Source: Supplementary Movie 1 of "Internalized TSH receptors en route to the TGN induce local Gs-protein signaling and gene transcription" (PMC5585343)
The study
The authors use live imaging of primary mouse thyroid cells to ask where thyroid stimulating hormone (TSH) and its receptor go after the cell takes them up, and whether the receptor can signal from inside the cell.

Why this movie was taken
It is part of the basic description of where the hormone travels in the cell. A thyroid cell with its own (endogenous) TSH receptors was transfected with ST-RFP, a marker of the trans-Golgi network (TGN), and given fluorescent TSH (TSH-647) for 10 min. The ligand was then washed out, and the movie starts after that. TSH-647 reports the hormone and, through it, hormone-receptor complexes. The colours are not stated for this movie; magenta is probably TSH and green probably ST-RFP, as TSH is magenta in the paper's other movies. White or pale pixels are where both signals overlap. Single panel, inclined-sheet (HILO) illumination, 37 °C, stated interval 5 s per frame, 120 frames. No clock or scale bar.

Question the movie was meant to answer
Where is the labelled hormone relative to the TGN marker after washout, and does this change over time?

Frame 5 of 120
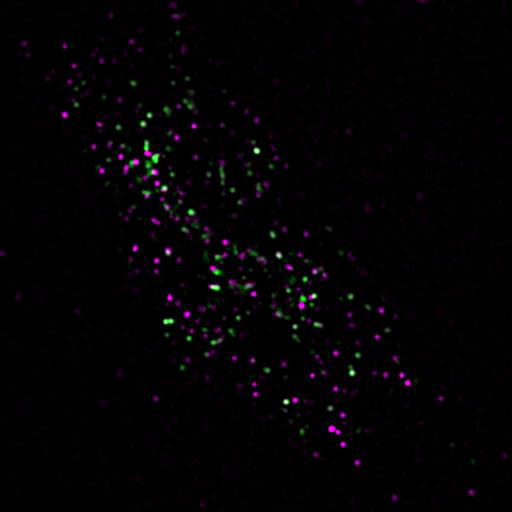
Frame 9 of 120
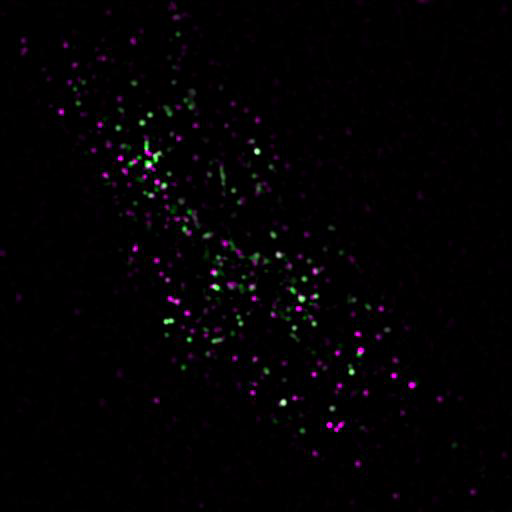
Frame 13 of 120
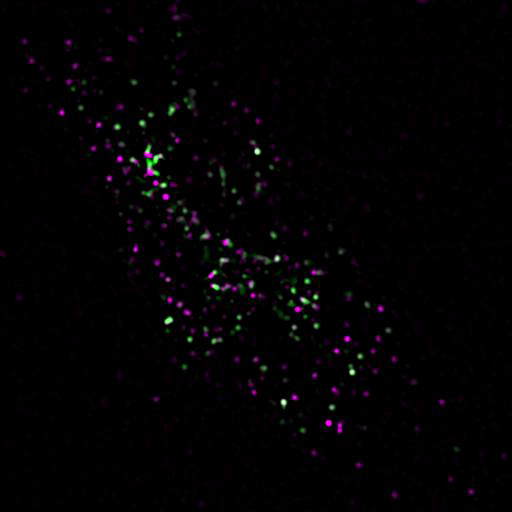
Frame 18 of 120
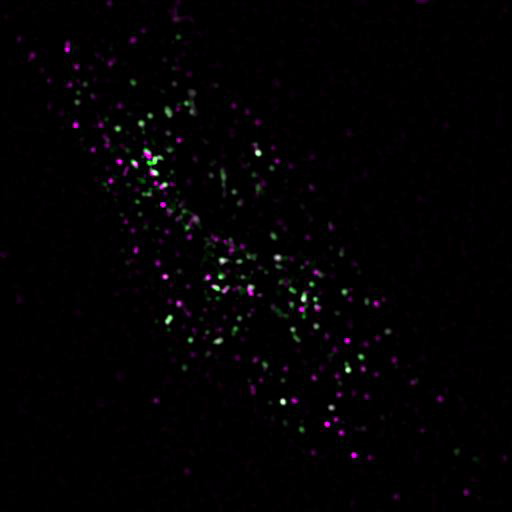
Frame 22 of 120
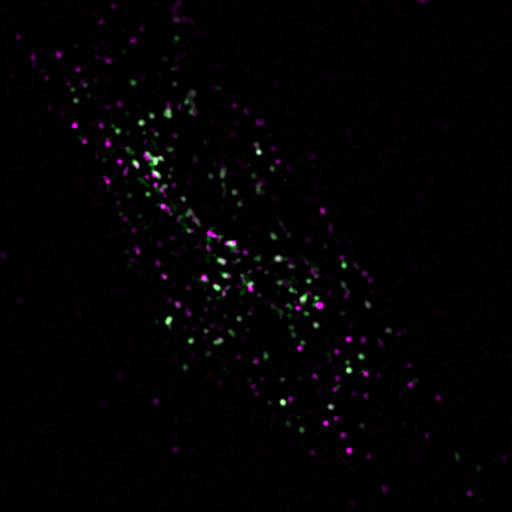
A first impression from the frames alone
Isolated ST-RFP spots gain hormone without a visible donor, while a spot visited by bright carriers does not clearly keep it. Frames: two bright ST-RFP spots near the lower end change gradually from marker-dominated to mixed. One ends slightly TSH-rich. Earlier measurements gave about 1.6- and 2-fold TSH gains with little ST-RFP change. No lasting docked bright carrier accounts for the gain in the sampled frames. A nearby ST-RFP spot, in contrast, is touched repeatedly by bright TSH puncta around frames 71-86 but still looks marker-dominated when they leave. Inference: bright-carrier contact may not be the main delivery step. Many dim or subresolution vesicles, or brief exchanges between 5 s samples, could carry the hormone. This would make large TSH endosomes and TGN-marked acceptors two separate branches, and object-based contact counts would miss the real flux.

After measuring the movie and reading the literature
Brightness correction clouds an apparent donor-free hormone gain
In one cell, most Golgi-marker spots become relatively hormone-rich, at least one of them with no hormone carrier seen close by, but the paper's brightness correction can explain part of that rise, so how the hormone arrives cannot be read from this movie.

A thyroid cell takes up labelled TSH, and over ten minutes the hormone becomes concentrated at ST-RFP structures. The first reader saw two isolated marker spots turn hormone-rich without a docked carrier, and a third, visited by carriers, not clearly keep the hormone. The proposal was that bright-carrier contact is not the main delivery step.

What cannot be tested comes first. Only processed frames of one cell exist, no second movie repeats the experiment independently, and no ST-RFP-only time-lapse is available. So neither absolute delivery nor its route can be shown.

What is seen: the donor-free description holds for one of two spots. Spot B gains with no other TSH spot within 9 px in any of 120 frames. Spot A has such a neighbour in seven frames; it fades while A steps up. ST-RFP also rises early in both, so focus contributes. Spot D returns to its earlier ratio after contact, 0.76 then 0.77, but that is one spot. A and B are not special: the ratio rises in 89% of 64 long tracks, and the 13 without contact rise 1.58-fold against 1.33 in the others.

The Methods state that bleaching was corrected by the Histogram method, and the TSH bright tail is indeed pinned throughout, although hormone-only spots fall from 171 to 37. The plugin's own paper warns of wrong correction when a receptor internalises. In a simulation with no delivery, marker spots gain anyway. I first took this as the main cause. A matched test narrowed it: on the same spots the model predicts 1.08-1.32x against 1.49x seen (11 spots), and 1.06-1.21x against 1.31x (19 spots), with no spot-by-spot correlation. Correction explains perhaps a fifth to two thirds of the displayed gain.

Something real remains. Equally bright TSH spots diverge, those with ST-RFP holding at 1.06-1.12x and those without falling to 0.51-0.72x over 24 frames. This agrees with the accumulation already plotted in Fig. 1d and with selective retention. Far-red conversion of RFP is untested.

On the route the evidence is divided. Contacts leave a small retained gain (0.022 log units, CI 0.002-0.034; 114 contacts), larger for 3-6 frame contacts (27), yet long contact-free runs gain little TSH overall (median 1.03x). Movie 2 shows merging.

The observation is partly confirmed; the route cannot be told. Hidden small carriers remain possible and would be ordinary retrograde transport. The accumulation itself is the paper's result.

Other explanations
1. Dim or sub-resolution carriers, or exchange between 5 s samples (first reader). For: B gains with 0 of 120 frames in contact; the 13 no-contact tracks rise as much as or more than the 51 contacted; part of the gain exceeds the artefact model. Against: no carrier of this kind is seen; over contact-free runs of 40 frames or more the median TSH fold is only 1.03 and 34 of 52 rise in ratio. About 20% as the main source of the residual gain.
2. Delivery by visible contact and fusion (the paper). For: Movie 2 and Fig. 1e; small retained gain after contacts; A's step. Against: B has no contact, D does not retain, and rise against contact fraction correlates at -0.27. Real in some spots.
3. Correction artefact alone: under 15%, see above.
4. Focus change: contributes in frames 1-15 (both channels rise); does not explain TSH rising where ST-RFP is stable.
5. ST-RFP bleed-through or far-red photoconversion. Against fixed bleed: basal co-localisation panel is black and BFA panel has green spots without TSH. For: TSH change scales with ST-RFP (r=0.76, 38 spots). No ST-RFP-only time-lapse exists here, so untested; about 5-10%.
6. Chroma compression (16-px blocks): colours during contact only.

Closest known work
PMC5585343 (source, opened): nearest biology; same cell, same accumulation, delivery assigned to visible fusion. Left as new: 1 isolated spot that gains with no visible carrier, 1 visited spot that does not retain, and no mechanism.
PMC7871415 (opened): nearest on method; says histogram matching assumes a stable fluorescence distribution and gives wrong correction when signal relocalises, naming receptor internalisation. Same warning; here its size is estimated.
PMC11020649 (opened, keyword passages): Rab4b/GARP endosome-to-TGN transport; carriers in close contact with the TGN marker; other cargo, no per-spot delivery traces in the passages read.
PMC9988951 and PMC8080899 (search openings only, not opened): reviews of endosome-to-TGN carriers and of organelle touching, kissing and fusing. Delivery by small carriers would be ordinary retrograde transport.

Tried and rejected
Rejected: my earlier reading that correction accounts for most of the rise; the matched per-spot test does not bear that out. Rejected: absolute fold gains as proof of delivery, since the bright tail is pinned. TSH rank among ST-RFP spots is not fixed (rho 0.64-0.75 all, 0.87-0.89 stable, against 0.96 at short lag in 67 tracks), as pure remapping would require; focus or uneven delivery could do this. Spot C: linker lost it after frame 51; it looks whiter by eye later. Off-cell puncta and background as gain reference: too dim. Rise against starting ratio -0.80: partly regression to the mean. Step at A as proof of transfer: confounded.

